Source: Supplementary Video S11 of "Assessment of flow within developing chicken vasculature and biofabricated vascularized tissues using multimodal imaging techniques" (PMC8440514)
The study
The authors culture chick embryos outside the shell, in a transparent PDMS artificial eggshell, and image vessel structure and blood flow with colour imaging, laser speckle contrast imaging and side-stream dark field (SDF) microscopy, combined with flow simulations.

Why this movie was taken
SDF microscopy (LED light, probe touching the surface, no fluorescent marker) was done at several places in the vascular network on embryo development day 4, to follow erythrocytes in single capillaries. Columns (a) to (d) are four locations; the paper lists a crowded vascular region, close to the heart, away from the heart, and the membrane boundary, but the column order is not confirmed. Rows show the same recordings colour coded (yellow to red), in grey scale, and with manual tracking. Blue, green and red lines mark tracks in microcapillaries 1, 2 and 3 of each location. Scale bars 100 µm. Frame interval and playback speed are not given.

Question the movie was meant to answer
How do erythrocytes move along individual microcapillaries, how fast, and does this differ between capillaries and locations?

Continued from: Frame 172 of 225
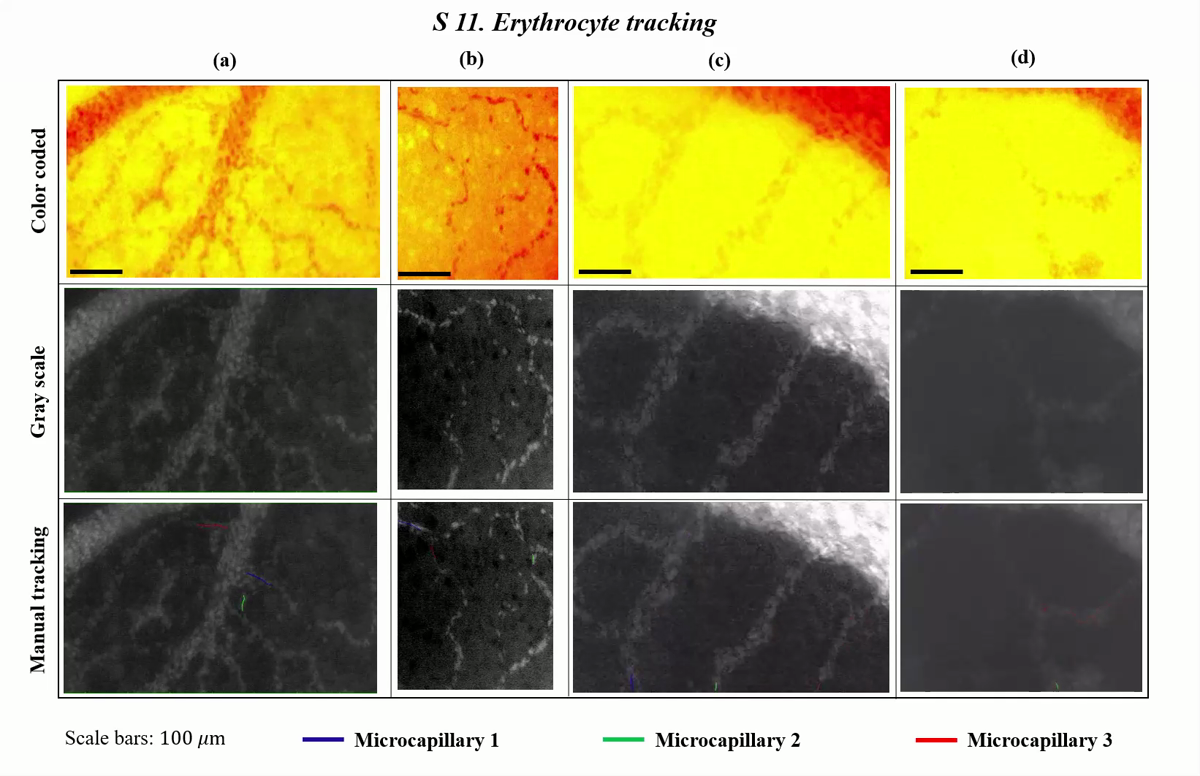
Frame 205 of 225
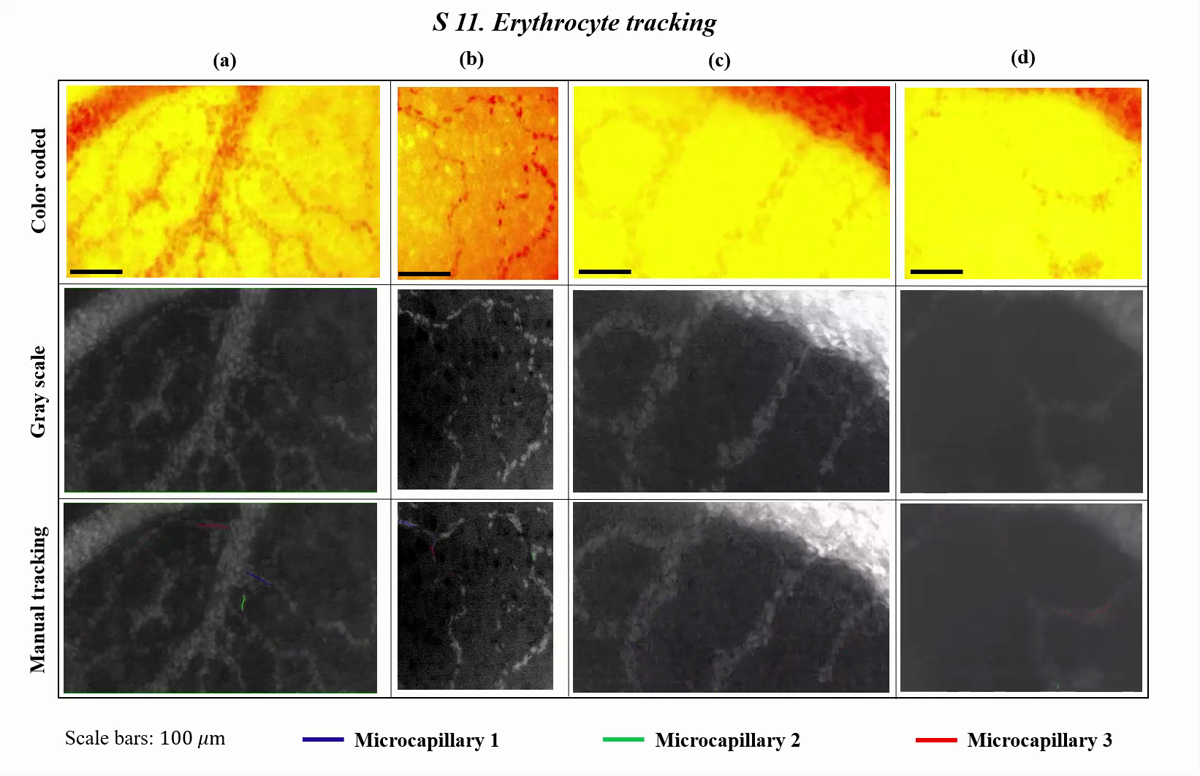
The circulation is still in its steady state: every capillary stays perfused along its old course, and the replayed tracks have only just restarted, so nothing here reports remodelling.

The last pass gives no sign that the feeding branches in (a) are faster than the tributaries in (c). The track in microcapillary 2 of (a) makes its sharp turn and keeps advancing almost to the end of the pass, as the tracks in (c) do. The visible erythrocytes in (a) average only about 3 to 6 µm per frame between surge and standstill, against roughly 24 and 15 µm in vessels 1 and 2 of (c), if the clips play alike and their scale bars are trusted. The branches in (a) would then be the slower ones, and their flow the more pulsatile.

In (d), the side branch toward the blood-dense corner shows as a string of erythrocytes, whereas the onward branch that track 2 takes is barely visible. The junction may share cells unequally, as bifurcations can deliver different haematocrits to their branches (PMC4552763), though contrast there is poor. The cells in the dense side branch creep, so a high cell density need not mean fast flow.

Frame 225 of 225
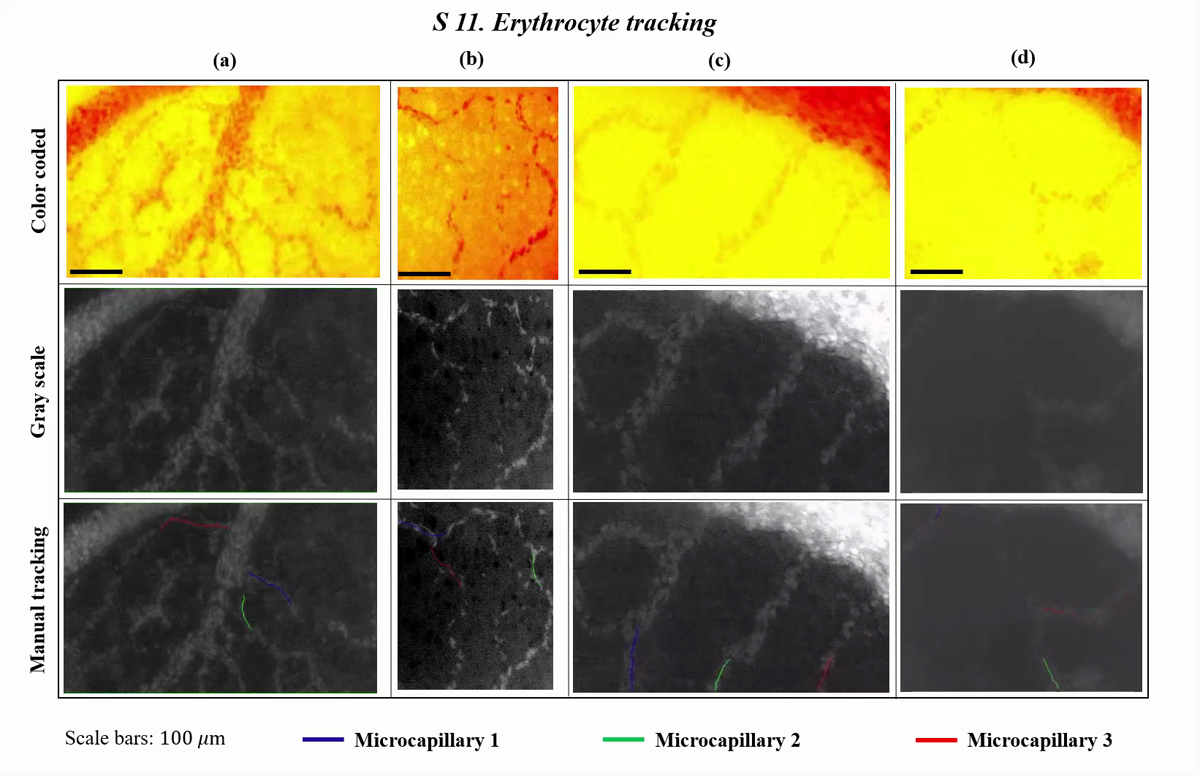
The circulation ends in the steady state it began in: the same capillaries are perfused, and the tracks complete one more replay and restart. No remodelling is resolved on this timescale.

This pass suggests in (d) that a sparsely filled vessel need not be slow. The track in microcapillary 2 covers roughly 315 µm, including over 100 µm along the faint onward branch, while the track in 3 reaches about 160 µm along the denser side branch. The visible cells move far more slowly than either track, but they point the same way: those in the side branch shift only 1 to 2 µm per frame, those on route 2 about 4 µm. Cell density and velocity can therefore vary separately.

In (c), the tracked cell 1 slows late while cell 2 keeps its pace, but the untracked cells in vessel 1 hardly share that slowdown, so it cannot decide between local resistance and uneven marking. Speed does differ between neighbouring capillaries, since tracks and visible cells agree on the order 1, 2, 3. Ranking locations would need more cells, matched scale bars and known frame timing.

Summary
A day-4 chick heart drives blood through extraembryonic capillaries, where haemoglobin makes erythrocytes visible while walls and plasma stay nearly invisible. The same fields in companion Video S10 identify (a) as the crowded region, (b) close to the heart, (c) away from the heart and (d) the outer boundary. After a still start (frames 1 to 5), cells move along fixed paths. By frames 9 to 14, flow in (a) leads away from a trunk and surges about every 5.6 frames in trunk and branches together, whereas cells in (c) converge on a large vessel and keep streaming. These probably represent feeding and draining ends of a network. In (d), two tracks separate at a probable junction. In (b), spaced cells and fuller strings alternate, so filling varies.

From frames 20 to 21, the same clip of about 17 frames replays to frame 225. Cell texture flickers inside the dense region in (c) while its margin stays put at the sampled line. No vessel opens, closes or remodels; later passes add no independent data.

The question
Partly answered. Erythrocytes follow consistent directions along individual capillaries, sometimes bending or diverging at probable junctions (frames 9 to 18). Speed differs between neighbours: in (c), cells 1, 2 and 3 cover roughly 320, 265 and 165 µm in one pass, and untracked cells agree at about 24, 15 and 6 µm per frame. Fields matched to the clock in Video S10, best in (d), suggest roughly 0.1 s per frame, which would mean about 40 to 170 µm/s in (c) after rescaling to that video's bars. Locations cannot be ranked. Tracks in (a) and (d) run several times faster than the cells visible there. Equal scale bars are drawn on fields enlarged differently: by the bars of Video S10, distances in (c) are overstated by about a fifth to a third, and those in (b) understated by more than a third. Playback may differ, and each capillary has one hand-tracked cell.

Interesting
First, flow in (a) is pulsatile, with near-standstills between surges, while (c) shows only single-frame hesitations that uneven video sampling could produce. With outward flow in (a) and converging flow in (c), this suggests arterial feeding and venous collection. At about 0.1 s per frame the surges would come near 0.6 s apart, slower than the 2.5 Hz typical of a day-3 chick heart (PMC3402486), so timing needs care. Confidence in direction is high, in vessel identity moderate. Record the heartbeat simultaneously, trace both large vessels to the heart, then stain for ephrinB2 and EphB4.

Second, the tracks in (a) and (d) outrun the visible cells, and one catches a cluster ahead of it (about frame 14). Tracks and recordings may have been joined at different speeds. Confidence is high that they disagree, low in the reason. Retrack the original recordings automatically.

Third, in (d) cells creep along a dense side branch while those on the route into the faint branch move somewhat faster. Erythrocyte density and speed may vary separately, as plasma skimming could allow. Confidence is low, because contrast is poor. Measure flow, diameter and cell flux in all three limbs, adding a plasma tracer.

